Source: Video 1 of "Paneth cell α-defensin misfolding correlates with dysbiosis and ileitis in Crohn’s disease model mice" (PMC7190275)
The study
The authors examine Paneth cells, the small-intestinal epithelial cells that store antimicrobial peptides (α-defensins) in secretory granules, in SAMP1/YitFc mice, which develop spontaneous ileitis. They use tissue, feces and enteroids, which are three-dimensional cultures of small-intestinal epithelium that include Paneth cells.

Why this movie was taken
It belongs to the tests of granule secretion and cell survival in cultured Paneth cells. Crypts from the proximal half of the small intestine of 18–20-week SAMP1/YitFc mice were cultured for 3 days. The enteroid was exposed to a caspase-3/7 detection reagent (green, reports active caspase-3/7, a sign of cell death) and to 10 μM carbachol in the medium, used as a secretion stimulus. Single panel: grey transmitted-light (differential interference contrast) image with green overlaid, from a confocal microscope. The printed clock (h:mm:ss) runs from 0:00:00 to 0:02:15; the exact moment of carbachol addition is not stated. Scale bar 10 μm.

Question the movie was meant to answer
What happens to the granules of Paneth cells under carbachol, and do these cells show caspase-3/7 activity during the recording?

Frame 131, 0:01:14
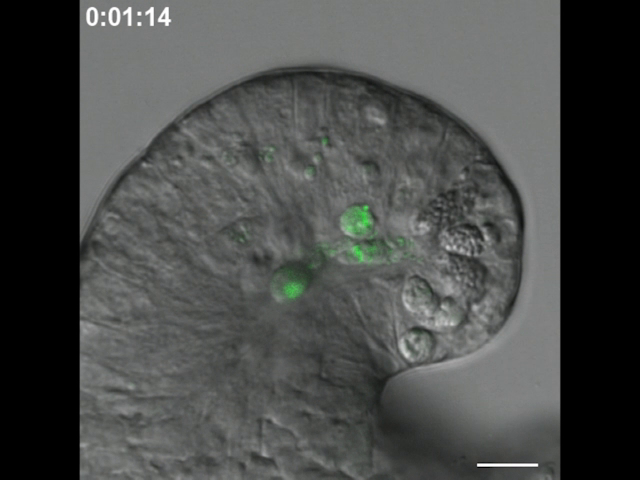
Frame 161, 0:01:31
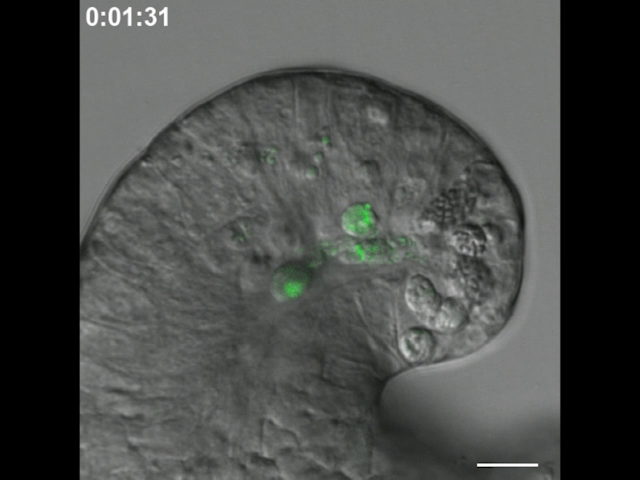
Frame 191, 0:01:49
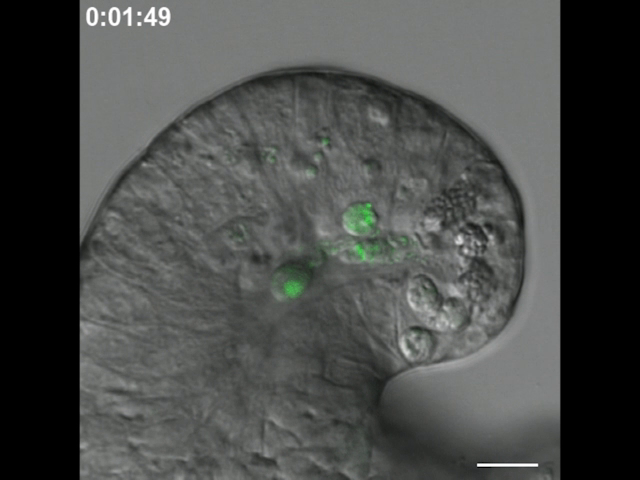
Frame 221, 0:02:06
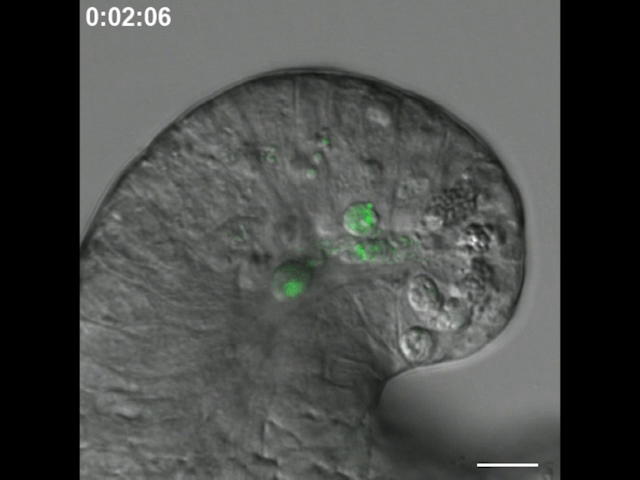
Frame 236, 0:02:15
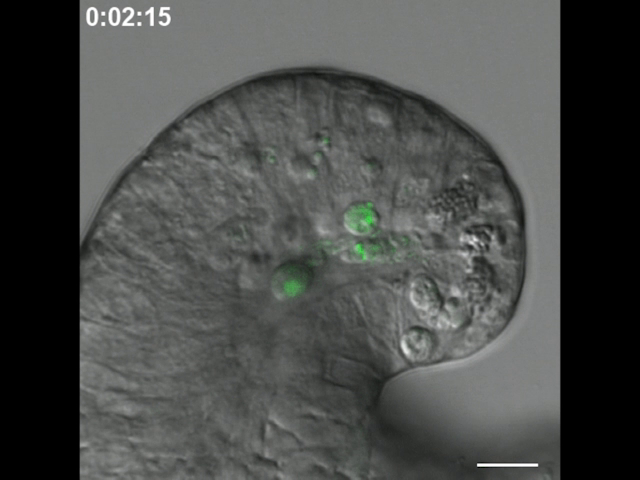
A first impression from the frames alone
The compact store's remaining granules turn into a bright, irregular patch that grows as distinct granules disappear. A bright spot appears near 0:01:37, spreads into an irregular patch, and extends toward the lumen while the countable granules beside it decrease. The neighbouring loose store keeps dark, distinct granules in the same image, so a global contrast change does not explain it well. I infer that granules are merging or their contents are swelling inside the cell, so part of the apparent granule loss may be conversion and not release. Local focus change or intracellular granule damage are alternatives.

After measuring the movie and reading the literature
A few emptying Paneth granules leave bright spots
In one stimulated gut culture, Paneth-cell granules vanished in abrupt steps of about a second, mostly leaving plain grey, while the 'growing bright patch' came from two granule-sized spots switching on one after another in a single store, for reasons this movie cannot settle.

The tests that would settle this finding are missing: no lumen tracer, no cargo label, no second focal plane, no second movie. The one proxy for granules fusing onto each other, whether events adjoin earlier ones more than chance, was not significant in any of three stores (p 0.07-0.20).

What is seen is narrower than first reported. In one enteroid, three granule stores retreat from the lumen in abrupt steps. I counted 45 local brightenings; 42 passed through at most one intermediate frame, so took about a second, and 33 of 38 that could be followed held at least 10 seconds. They became more frequent with time: 2 in frames 4-88, 15 in 89-161, 28 in 162-233. Smooth epithelium gave none. The carbachol time is unstated, so timing does not prove cause.

Most steps do not leave a bright spot: 26 of 45 end at or below background grey. Five end bright and two strongly bright, and those two make up the patch the first reader saw. The first spot, about 1.3 µm wide, appears at frames 168-170; the second, about 2 µm deeper, at 202. Between them the patch shrinks by half, and it enlarges again as a distinct granule vanishes at 215. Thus it grows by steps, mainly inwards. The loose store is not a clean control, because it has a paler edge patch of its own. Surrounding granules are unchanged across each switch, so global focus or contrast is excluded, but a one-granule focus or edge effect is not. Green does not rise in the stores.

The granule losses are best read as ordinary secretion. The same laboratory preparation in wild-type mice releases apical granules first under this dose, and granule area lost tracks labelled volume lost (PMC6389922). The inward order here holds in two stores, not in the loose one. The two bright spots may be fused compartments that linger, as in pancreatic acini, about 50%; a DIC edge effect or swelling without release remain possible. Sequential granule-on-granule fusion is possible at about 25%.

The source paper reports area lost and absence of caspase signal. Its Fig S7B post-stimulation still, enlarged, shows the patch, unmarked and undiscussed in passages read. Its electron micrographs in Fig 2 and S4 are of tissue without carbachol. What is left as new is step timing and two unexplained bright spots in one store: a small case, worth a tracer test, and no evidence for a new conversion pathway.

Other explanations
1. Local focus, overlap or DIC-edge effect (loss of one granule exposes a bright edge of its neighbour), about 25%. For: one plane; DIC brightness follows edges; only 2 of 45 jumps become strongly bright, and other bright edges exist in the compact store from frame 1. Against: spots are new and granule-sized while the surroundings stay 0.98-0.99 correlated.
2. Intracellular merging or swelling without release (first reader), about 15%. For: bright material sits within the store's outline, adjoining spots join, and these spots differ from most losses. Against: 26 of 45 jumps end at or below background, as in loss; the patch shrank from 60 to 27 px over frames 192-200. Cargo was not measured, so not excluded.
3. Granule damage by light or dying cell, about 10%. For: continuous imaging can impair Paneth secretion (dose not matched). Against: no green rise in any store, though caspase signal over about 2 min would not exclude other damage.
4. Global contrast, focus, drift or splice, under 2%: checks.
The 50% for lingering fused compartments is in best_explanation.

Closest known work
NEAREST, opened: PMC6389922, mouse enteroid Paneth cells, confocal DIC, 10 µM carbachol: apical granules released first, most within 10 min; area loss tracks Zinpyr-1 volume loss (r = 0.90). Same stimulus, cell and inward order. Left as new: step timing of single losses, and two bright residues, in one SAMP1 enteroid. Its videos could not be viewed, so the residues may be visible there.
PMC3355174 (opened): pancreatic acini, tracer-proven sequential fusion of up to five granules, seconds apart. Here there is no tracer and the adjacency test was negative.
PMC3388092 (opened): fused pancreatic granules lose contents (time constant about 6 s) without contracting or disappearing; its reference list names Thorn and Parker 2005 on lingering 'ghost granules' (not opened).
PMC11567556 (opened): light dose can impair Paneth secretion.
PMC6155010 (opened): keyword search gave no secretion or fusion passages beyond the abstract.
PMC12866826 (abstract opening only): carbachol-triggered compound exocytosis in colonic goblet cells.

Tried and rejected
Went against my reading: adjacency of successive events (p 0.07-0.20); bright residue as a general outcome (5 of 45 bright, 3 of 38 bright and lasting), which withdraws my earlier claim that emptying granules generally leave bright spots; inward order in the loose store (rho 0.22, p 0.36); blob counts flat in retreating stores; weak control margin (dead-cell area 18.9 against threshold 20); 14 downward jumps beyond 20 also occur, so not every step is a brightening; two jumps precede frame 89.
Rejected from the first reader: smooth growth, patch-free loose store. Rejected artefacts: global focus and contrast. A search for electron microscopy of carbachol-treated Paneth cells found nothing open.

